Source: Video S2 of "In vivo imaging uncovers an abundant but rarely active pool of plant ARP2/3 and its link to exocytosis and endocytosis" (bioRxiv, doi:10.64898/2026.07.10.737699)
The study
ARP2/3 is a seven-subunit complex that nucleates branched actin filaments and is activated in plants by WAVE/SCAR. The authors image fluorescently tagged subunits of both complexes in living Arabidopsis thaliana epidermal cells to study their location and behaviour, and their relation to the cytoskeleton and membrane trafficking.

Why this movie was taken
It is part of the basic description of tagged subunits in the cortical cytoplasm, the layer just under the cell surface. It shows a hypocotyl epidermal cell of a 5-day-old seedling: an arpc5 mutant rescued with GFP-ARPC5 (UBQ promoter). Single greyscale panel; bright signal is GFP-ARPC5, an ARP2/3 subunit. Variable angle epifluorescence microscopy lights only a thin layer near the outer surface. No drug treatment is stated. Exposure 400 ms; 120 frames, about 0.4 s apart; printed clock (mm:ss) runs from 00:00 to 00:47. Scale bar 5 µm. Brightness and contrast were adjusted. The frames carry no genotype label; the identification rests on the file name.

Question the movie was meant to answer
How is the ARPC5 signal distributed in the cortical cytoplasm, and does it change over time, and if so how?

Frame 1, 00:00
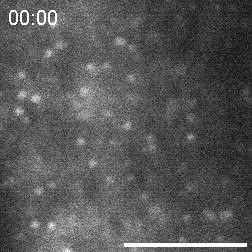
The outer cortex of a hypocotyl epidermal cell is a thin layer of cytoplasm pressed between the plasma membrane and the large vacuole, crossed by actin filaments and busy with vesicles and organelles. ARP2/3 works here as a seven-subunit nucleator. From work in many systems, it is intrinsically inactive until nucleation-promoting factors switch it on, and plants rely on WAVE/SCAR for this (PMC3709099). Once active, it binds an existing filament and starts a branch. ARPC5 is one of its small subunits, and here GFP-ARPC5 replaces the missing native protein, so its position should report the complex, although a UBQ promoter may also supply some unassembled subunit.

At the start, the cell holds ARPC5 in two pools. Roughly forty discrete puncta, about half of them bright, lie scattered through roughly 10 × 10 µm of cortex, some in pairs and none tracing an obvious filament. They are about 0.3 µm across at half height, so close to the diffraction limit. Between them, a diffuse haze probably represents cytosolic or loosely membrane-bound complex; in fixed pavement cells such signal followed the uneven thickness of the cytoplasm (PMC3709099), which may explain its patchiness here. The puncta differ in brightness, through copy number or depth in the lit layer.

A single frame cannot tell whether puncta are nucleation sites at the membrane, complexes on vesicles or other assemblies. In that fixed tissue many ARP2/3 puncta sat on organelles touching actin bundles and were thought mostly inactive. Persistence and movement over the next 47 seconds will help separate these.

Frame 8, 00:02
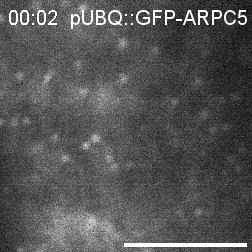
The cell replaces nearly its whole set of ARPC5 puncta within about 2.8 seconds, mainly because each one is brief. Of some two dozen bright puncta at the start, only a few still have signal at the same place. Yet from one frame to the next more than half reappear within 0.1 µm, and shifts of 0.2 to 0.5 µm are hardly commoner than chance neighbours would give. Loading and loss at fixed sites therefore explain this turnover better than fast travel on vesicles, which myosin and streaming carry at micrometres per second in plant cells.

Two sites hold still throughout: one near the top, though its brightness varies, and a faint one near the left edge. A bright pair on the left keeps its place for two consecutive frames, then is largely gone 0.4 s later. The short streak now on the left, about 0.6 µm long, may be a punctum moving during the 400 ms exposure or two close neighbours. Disappearance alone cannot separate disassembly from transport or leaving the lit layer.

The haze changes less: its central and lower patches persist while shifting, probably marking thicker cytoplasm, so a general focus change is unlikely.

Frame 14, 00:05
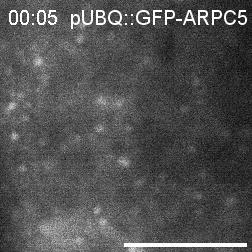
Many ARPC5 puncta look like brief, anchored residents of the cortex. In the left part of the cell, one stays within about 0.1 to 0.15 µm for roughly 2 s, brightening then dimming; the paired puncta near the centre hold position for at least 1.2 s, then are lost within 0.4 s. A new one further up appears abruptly and keeps its place for the last 0.8 s. Freely diffusing complex would blur during 400 ms, so these are probably tethered to membrane, actin or a paused vesicle, with ARPC5 arriving and leaving. Whether they nucleate actin cannot be told without a filament marker, and movement in depth could mimic arrival and loss.

Where the short streak stood on the left, a round punctum now holds its place for three frames, so rapid transport is unlikely there and neighbouring sites loading in turn fit better. Central puncta do shift slightly, and the haze persists, so the cytosolic pool is not noticeably depleted.

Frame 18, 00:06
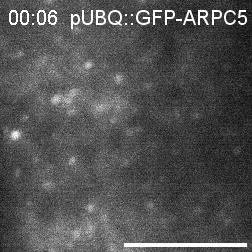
The cell keeps turning over ARPC5 at individual cortical sites, each on its own schedule. One punctum near the left edge, already in place since about 3 s, holds within about 0.1 µm for another 1.6 s, dims, then becomes the brightest in the field. Another, in the upper part, appears within 0.4 s and stays put for 1.2 s, while the bright central one holds for 1.2 s and then loses most of its signal in a single frame. Because neighbours brighten and fade out of step, a shared focus change cannot explain this. Local binding and release is likely, though small movements in depth remain possible.

In the last 0.8 s, several puncta gather within about 1 µm in the upper left, where there had been mainly haze. Two keep their places while a brighter one joins. They may share a favourable patch of membrane or actin, or sit on one organelle.

A short doublet on the left stands for three frames, then loses one member while the other, the faint site occupied since the start, stays. Elongated signals here can therefore be neighbouring sites rather than motion blur.

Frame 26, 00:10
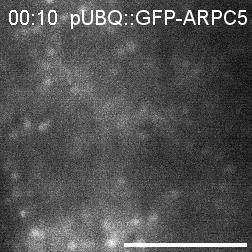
The cell keeps loading and unloading ARPC5 at separate cortical sites, and the upper-left group shows that its members behave independently. Its brightest punctum is lost within 0.4 s, while a neighbour keeps its place for roughly another second before fading into the haze. The group does not move off together, which weakens the idea of one shared organelle. Just above it, another punctum appears, stays within about 0.1 µm for about 1.6 s, brightens, dims and is gone. The very bright left-edge punctum halves within 0.4 s and is nearly lost about a second later.

Beside it, the faint site occupied since the start is still there after nearly 10 s, shifting only 0.1 to 0.2 µm. Residence times therefore range from under a second to many seconds, and a tethered site can drift with its support.

By the end, four puncta form a slanting row about 3 µm long in the lower cortex, two of them already in place shortly before. They may lie along an actin cable or a cytoplasmic strand, though chance alignment is possible. Fewer puncta stand out brightly than at the start, and they look slightly broader, so the cortex may have moved within the lit layer as well. The lower haze persists while the central haze shifts, probably as cortical cytoplasm redistributes.

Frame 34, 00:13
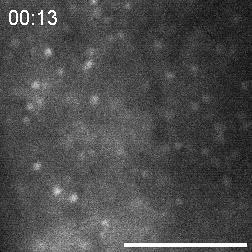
The cell reuses some cortical ARPC5 sites while abandoning others. In the pair near the left edge, one member holds within about 0.1 µm throughout the roughly 3 s interval, brightening then fading. It is the faint site present since the start, so ARPC5 has now occupied it for about 13 s, far beyond the usual second or two. Its partner disappears, returns about 0.4 µm away, then is seen near its old place before going again. Rebinding at a persistent membrane or actin patch could explain this, as could a wandering vesicle.

The slanting row dissolves within about a second without its puncta moving along it, which weakens the earlier cable idea without excluding it.

By the end, a new pair in the lower left and several upper-left puncta hold position across the last two frames, and many faint puncta dot the dimmer side of the cell. Recruitment may have risen, but because puncta sharpen widely as the lower haze weakens, cortex moving within the lit layer could contribute.

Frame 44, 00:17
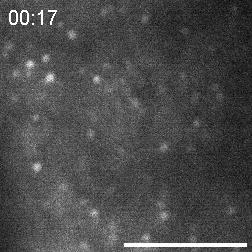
The cell keeps a few ARPC5 assemblies anchored much longer than the rest. In the left cortex, one punctum is seen within about 0.1 µm of the same place for at least 3.5 s and ends bright. Just below it, one member of the new pair lasts almost as long and is lost only in the final moments, after its partner has gone. A third punctum joins beside them around 15 s and stays for a second or more. The faint left-edge site, occupied since the start, is finally lost within 0.4 s near 16 s. These sites probably sit on a stable membrane or actin support, but one steady spot could be a durable complex or subunits exchanging in place.

The upper-left cortex behaves differently: its older punctum holds for about 1.6 s, the signal then creeps roughly 0.5 µm and becomes a short doublet, and by 17 s a bright new cluster stands there. This fits the repeatedly occupied patch suggested earlier, although moving vesicles could also contribute.

Elsewhere puncta still come and go singly, but the rise begun near 13 s persists: about twenty bright puncta now stand out per frame, against about ten between 8 and 12 s and a similar twenty at the start. Because they are also slightly sharper than in the sparse period, the cortex settling back into the lit layer may explain it as well as renewed recruitment.

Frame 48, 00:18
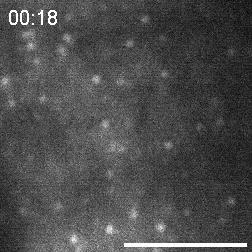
The cell dismantles the upper-left ARPC5 cluster within a second or so, while holding other sites in place. Its brightest punctum is lost within 0.4 s, and the bright, apparently long-lived punctum in the left cortex goes just as quickly. A site's longevity or brightness therefore does not protect it from sudden loss, although slipping out of the lit layer could look the same.

One cluster member stays put and brightens. Signal then appears about 0.5 µm away, and next beside an upper neighbour, where an elongated patch resolves into two puncta. Short-range movement at roughly 1 µm/s, perhaps on a vesicle, is possible, but so is fresh recruitment.

In the central cortex, ARPC5 appears at one site within 0.4 s and holds for over a second, while an adjacent site brightens, dims and vanishes. Another punctum lasts throughout but drifts about 0.2 µm, as if its support is moving. Several new lower sites persist into the final frame, so occupancy relocates without an obvious overall loss.

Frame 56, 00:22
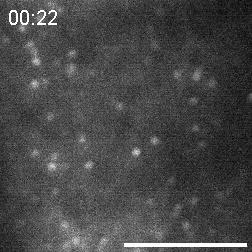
The cell concentrates ARPC5 at a chain of central cortical sites, which then empty out of step. Around 20 s, several puncta trace a bent line about 2.5 µm long. Its members hold their places rather than travel along it: one stays within about 0.1 µm to the final frame, roughly 2 s, while others fade. A shared actin cable or strand edge could hold them, which partly revives the idea weakened at 13 s, though chance alignment remains possible.

At the chain's upper end, one punctum gives way within 0.4 s to a ring-like group about 0.6 µm across. It shrinks to two puncta, then one faint one, over the next 1.6 s. ARPC5 may have briefly decorated a small organelle, but several neighbouring sites could look the same.

Elsewhere, the bright lower puncta at 18 s are lost one by one, while a new lower-left site persists for about 1.6 s, drifting slightly. Three puncta gather on the dimmer side late on, so occupancy again relocates without an obvious overall rise or fall.

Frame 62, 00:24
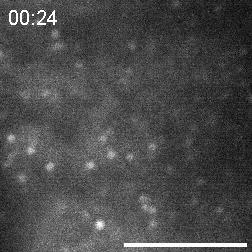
The cell holds its steadiest lower-left ARPC5 assembly in place while neighbours turn over around it. That punctum, loaded near 19 to 20 s, stays within about 0.1 µm for the whole 2.5 s at nearly constant brightness. Its partner arrives 0.4 to 0.5 µm away within one frame, dims over a second and goes, so close neighbours turn over independently. Two central sites each hold for about 1.6 s, as anchored complexes would.

Nearby, another punctum is lost by the frame after 22 s. After about 1.6 s without signal, ARPC5 appears roughly 0.15 µm from its old place and then within 0.1 µm of it, bright at 24 s. A patch that rebinds complex could explain this, but so could a chance arrival close by, a passing vesicle or a tethered support dipping out of the lit layer.

The upper-right group empties within about a second, while new sites fill along the left edge and lower cortex, including a very bright one. By 24 s bright occupancy favours the lower half, but cortical tilt or thickness could contribute.

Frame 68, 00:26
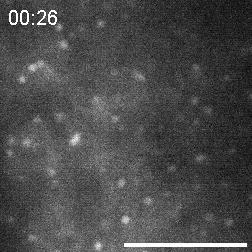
The cell holds several ARPC5 assemblies on supports that creep independently. One in the left cortex, the same assembly that held still in the previous interval, lasts the whole 2.5 s while drifting about 0.25 µm down the field and dimming late, so it has now been occupied for about 7 s. Another in the lower cortex is clear for at least 1.6 s and drifts a similar distance the opposite way, so whole-sample movement is unlikely. At roughly 0.1 µm/s, this is far slower than typical streaming and would fit tethering to a slowly shifting membrane or actin support.

Turnover continues alongside. The brightest lower punctum is lost within about 0.8 s. A nearby cluster thins to one punctum, its site occupied throughout.

Late on, a left-cortex elongated signal fades as a similar one brightens 1.8 µm away. Transport would need nearly 5 µm/s, but a faint signal already marked the second place, so local recruitment or two adjoining sites is likelier.

An upper-left group forms within the last second, and bright puncta no longer favour the lower half, so that bias was transient.

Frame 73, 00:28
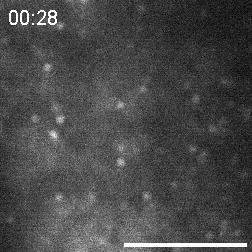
The cell runs two kinds of ARPC5 residence side by side. Four puncta, in the upper cortex, the left cortex, the lower cortex and the dimmer side, last the whole 2 s. Three hold within about 0.1 µm, while the lower one drifts roughly 0.2 µm, as if its support creeps.

Other sites empty and refill beside them. The bright elongated left-cortex signal becomes a round punctum with a partner about 0.6 µm away. The partner fades first, and the original goes only in the last 0.4 s, so adjoining sites now look likelier than fast transport. The upper-left group loses its brightest member within one frame of its peak. A punctum then brightens 0.6 µm away, where faint signal already lay, so recruitment there fits better than a jump.

In the central cortex, a site appears and holds for 1.2 s. Late on it gains a neighbour, whose separation grows from about 0.4 to 0.6 µm; that neighbour may be moving or may be two successive bindings. Haze strengthens in the lower cortex, probably through cytoplasmic redistribution, and may hide faint puncta there.

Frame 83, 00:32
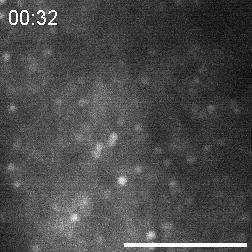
The cell keeps some ARPC5 sites loaded for one to several seconds while others flash on and off. A dimmer-side punctum stays within about 0.1 µm from 30 s to the end, and a left-edge one loads near 30.5 s and is also still there. In the lower left, another is held for about 1.2 s and then lost. A short chain of three puncta stands nearby at 31 s. Within 0.4 s only one member is clearly left, so neighbours again unload separately. Left of centre, ARPC5 appears brightly within 0.4 s, stays for two frames and is much dimmer in the next, so loading and partial loss can each take under half a second, unless the support moved in depth.

At 32 s, two parallel elongated signals, about 0.6 µm long and 0.7 µm apart, stand in the central cortex. The upper site had already held a punctum for over a second, and the lower one a round punctum in the frame just before, so both lengthened from occupied places. Adjoining recruitment probably explains this. A short movement is possible for the lower one, but a round, bright punctum beside them argues against whole-sample movement. Short actin segments or small organelles could align such sites.

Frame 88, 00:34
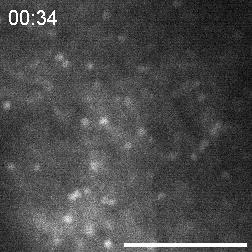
The cell keeps several ARPC5 sites anchored while their occupancy changes one by one. A left-edge punctum stays within about 0.1 µm for the full 2 s, and so for about 4 s since it loaded. In the central cortex, two puncta about 1.5 µm apart hold equally still for at least 1.2 s. A third then loads between them within 0.4 s at nearly full brightness, one frame before the right-hand one is lost. Docking points on one actin cable or membrane patch could explain that row, though this is a guess.

Of the two elongated signals, the upper one rounds up within 0.4 s and the lower one after about 1.2 s. Each loses its lower end and keeps its upper end, and neither is displaced by more than about 0.4 µm before it goes. Fast travel is therefore unlikely, and adjoining sites emptying separately fits better, though the lower one could have made one short step.

The bright round punctum beneath them dims in place over about 1.2 s, so ARPC5 can leave gradually as well as abruptly, unless its support slowly sank. In a new lower pair, one member stays fixed while the other creeps about 0.25 µm, suggesting that even close neighbours can have independent supports.

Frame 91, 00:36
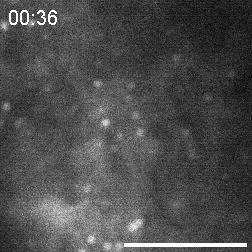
The cell clears many ARPC5 sites within 1.2 s but keeps a few firmly occupied. The left-edge punctum held since about 30.5 s weakens and is lost, after some 4.5 s. A different left-edge site, about 2.5 µm higher, has meanwhile loaded and stays within about 0.1 µm throughout, as does the bright central one. Both stay sharp, so a shared loss of focus is unlikely. The upper-left pair and its neighbour disappear, the neighbour after drifting about 0.25 µm. On the dimmer side, a chain about 1.6 µm long empties first at its upper end while its lower members hold until the last 0.4 s, as docking points along one actin cable might.

Loading also varies in pace. Above the central punctum, a faint site first seen near 34 s brightens in place over about 0.8 s. In the lower cortex, two weak neighbours become one bright elongated signal within 0.4 s, through recruitment or by converging.

Lower-left haze strengthens after a one-frame flash there. Thicker cytoplasm, possibly hiding puncta, is likelier than released ARPC5 alone.

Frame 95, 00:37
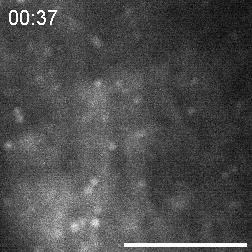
The cell unloads the two ARPC5 assemblies that looked firmest at the start of the interval, while other sites stay occupied. The bright central punctum loses about half its signal within 0.4 s and then dims further in place over the following second. The left-edge one, loaded about 2 s earlier, holds for one more frame, fades over about 0.8 s and is gone. By contrast, an upper-central punctum stays within about 0.1 µm throughout, so general defocus is unlikely. The lower elongated signal becomes one round punctum within 0.4 s, then vanishes, as adjoining sites emptying in turn would.

In the lower-central cortex, one site, already occupied since about 33 s, persists for the whole 1.6 s and gains a neighbour about 0.4 µm above it at the end, which could mark a favoured patch. Right of centre, two puncta separate from about 0.35 to 1 µm over 0.8 s. One may be travelling on a vesicle, but fresh recruitment could mimic the final step.

The lower-left haze spreads and weakens, favouring redistributed cytoplasm over a local release of ARPC5.

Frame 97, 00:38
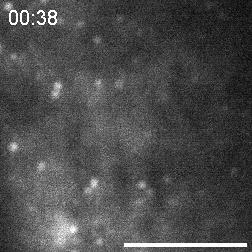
The cell swaps ARPC5 occupancy among adjoining sites within 0.8 s, while at least five puncta keep their places within about 0.1 µm. In the lower-central pair, the upper member, which had only just arrived, nearly doubles in brightness, while the older lower one stays in place at about its earlier level. Their separate behaviour suggests that the two sites load independently, even if they share one support.

Near the bottom of the cell, three sites show how fast this can go. A faint middle site brightens in 0.4 s, then it and its bright right-hand neighbour are both lost in the next 0.4 s, while the left one stays. Haze thickens around the survivor, so movement of cytoplasm or cortex there may contribute to the loss.

In the upper left, a faint site grows into a bright doublet as another doublet, about 1.8 µm away, fades. Recruitment fits better than transport, because signal was already present. A left-edge punctum brightens while creeping about 0.2 µm, consistent with a tethered but shifting support. Another appears below it in one frame and holds.

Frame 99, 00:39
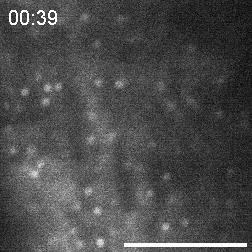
The cell shifts ARPC5 occupancy among sites within small groups, so the same patches stay occupied while their members change. In the lower-central pair, the recently arrived upper punctum dims over 0.4 s and is lost in the next, while the lower one, in place since about 33 s, brightens slightly and stays within about 0.1 µm. Two upper-central puncta about 0.9 µm apart also stay put as the left one, seen since about 34 s, peaks and dims and the right one brightens. Such opposite changes could be coincidence between independent sites rather than an exchange.

In the upper-left doublet, one member remains and the other is lost. Signal appears about 0.4 µm to its side, and two faint sites brighten in place to make a group of four. This favours local recruitment, although the first step could be a short movement.

The left-edge punctum dims while still creeping. More puncta are visible by the end, including on the dimmer side, but the bright lower haze has thinned and spread. Narrow lanes with little ARPC5 haze, about 2.5 µm long, have opened in the lower-central cortex in the last seconds. They probably mark thinner cytoplasm or an organelle that excludes the complex, so shifting cortex may contribute to the apparent gain.

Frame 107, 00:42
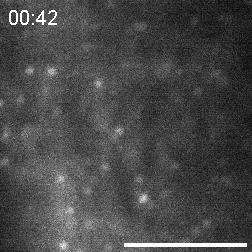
The cell empties most of its upper-left and left-edge ARPC5 sites while at least two others stay occupied for nearly the whole interval of about 3 s. One, in the upper centre, keeps within about 0.1 µm but dims near 41 s, peaks near 42 s and dims again, so subunits may exchange at a lasting support; it has now been occupied for about 8 s. The other, the lower-central site loaded near 33 s, fades only at the end, after almost 9 s.

The upper-left group shrinks to one punctum, which shifts about 0.3 µm and is gone by 41 s. A left-edge chain of four is mostly lost within 0.4 s. Fewer puncta are sharp around 41 s, and several dim together, so cortex moving in depth may contribute, although a central punctum stays bright. The haze meanwhile separates into vertical strips with darker lanes between them, one of which persists in the lower centre, as if the cortical cytoplasm were being redistributed.

By 42 s, sites refill. Just above the old group, one punctum anchored for about 2 s brightens and gains a neighbour about 0.9 µm away. In a lower-central pair further right, both members keep nearly fixed places, but the lower one brightens strongly at the end, again showing separate loading.

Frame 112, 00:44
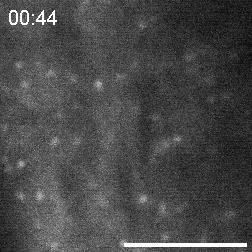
The cell keeps two ARPC5 sites anchored within about 0.1 µm for the whole 2 s, as neighbouring sites fill and empty. The upper-centre punctum, present since about 34 s, dims sharply near 43 s and recovers in place. This fits subunits exchanging at a lasting support, although a brief movement in depth could do the same.

The lower-central punctum becomes part of a bent chain about 2.4 µm long. Its other members load beside it without travelling, then the upper one is lost within 0.4 s. Docking along one actin cable would fit, as would chance alignment. The chain borders a dark, haze-poor lane, and a second lane deepens higher up, so cytoplasm is still being redistributed here.

The upper-left pair vanishes together within 0.4 s. Faint signal returns at the right-hand site after about 1.2 s, so that patch may rebind ARPC5, though a chance arrival or movement in depth is possible. In the lower left, two bright adjoining puncta also fade within 0.4 s.

On the dimmer side, one punctum holds for about 1.6 s while diffuse signal beside it becomes a curved streak about 1.4 µm long. ARPC5 may be decorating a short actin segment or organelle, though closely spaced sites could merge into this shape.

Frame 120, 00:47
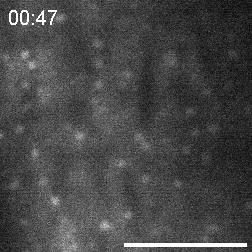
The cell ends the movie still trading ARPC5 among cortical sites, with no lasting overall gain or loss of puncta. Its steadiest recent assembly, the upper-centre punctum, remains within about 0.1 µm. It dims near 46 s, recovers and weakens again. Since it has been there since about 34 s, its roughly 13 s of residence probably reflect a stable support, perhaps with subunits exchanging on it, though movement in depth could contribute.

A lower-central site loads just after 44 s and holds to the end, as its older neighbour about 1 µm away fades after more than 6 s. The upper-left group builds to several puncta by 46 s, then thins. One member stays nearly fixed while its partner shifts about 0.25 µm.

The curved streak breaks into separate puncta within a second and its end member keeps its place until about 46 s, so closely spaced sites now look likelier than a continuously decorated filament. Long dark lanes still cross the haze.

The movie thus shows a persistent haze and mostly short-lived, locally anchored puncta, with a few that last far longer. Whether these sites nucleate actin or sit on membrane compartments remains open without a second marker.

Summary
ARP2/3 nucleates branched actin once activated, in plants by WAVE/SCAR (PMC3709099). In this cell, ARPC5 occupies two pools throughout 00:00–00:47: a diffuse haze, probably cytosolic or loosely bound complex, and about thirty to forty near-diffraction-limited cortical puncta per frame, ten to twenty of them bright. More than half of the bright puncta reappear within about 0.1 µm in the next frame, against about 2% by chance, and longer steps are hardly above chance, so turnover at anchored sites dominates over transport. Bright puncta typically last about 1 s; roughly half are gone within 0.8 s, and many appear or vanish within one 0.4 s frame. About one in twelve lasts over 3 s. The longest are a faint left-edge site (00:00 to 00:16), the upper-centre site (34–47 s, about 13 s), a lower-central site (33–42 s) and a left one (19–27 s) that drifted about 0.4 µm. Bright puncta dipped to about ten per frame at 8–13 s and recovered to about twenty, perhaps through cortical depth; no lasting gain or loss follows. Haze thickened in the lower left near 36 s, and long haze-poor lanes opened in the centre from about 36 s, probably as cytoplasm shifted. Mean signal falls by nearly a fifth, which may be bleaching.

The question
ARPC5 is distributed as discrete puncta scattered over a patchy haze, and it changes continuously: individual puncta appear, hold, dim and vanish within seconds while the overall pattern persists. The movie answers this partly. Distribution is clear in the frames at 00:00, 00:13, 00:26 and 00:47. Turnover is shown by consecutive frames, especially 5–6, 17–18 and 38–39 s, where neighbours change out of step. Lifetimes are approximate, because 0.4 s sampling misses briefer events and crowded puncta can be wrongly linked. Movement in depth can mimic binding or loss. One cell without a second marker cannot show whether puncta are fully assembled ARP2/3, nucleating actin or on membranes.

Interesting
1. Some sites seem to be re-occupied, as in the lower left at 22–24 s and the upper left at 42–44 s. Across the movie, however, a place that has just lost a bright punctum is not clearly refilled more often in the next few seconds (2.9% of frames) than more than 16 s away in time (2.5%), although places 0.9 µm beside are filled less (about 1.6%). This argues against common quick rebinding and suggests, at most, mildly favoured patches. Confidence is low. Co-image a SCAR subunit and a plasma-membrane marker over longer movies.

2. A minority of sites far outlast the rest, and the upper-centre one repeatedly dims and recovers. Subunits may exchange on a stable support. Confidence is high for long residence, low for exchange. Bleach single puncta, and compare lifetimes with and without SCAR.

3. Puncta sometimes stand in short rows and load separately (20, 34 and 44 s), and some creep independently. Overall, pairs of puncta are spaced almost as chance predicts beyond about 0.6 µm, so most rows and groups need no cable. In the companion movie with LifeAct, some ARPC5 puncta lie on filaments and many do not. Confidence in docking along cables is low. Co-image actin and endomembrane markers, and test whether long residence and creep survive latrunculin B.

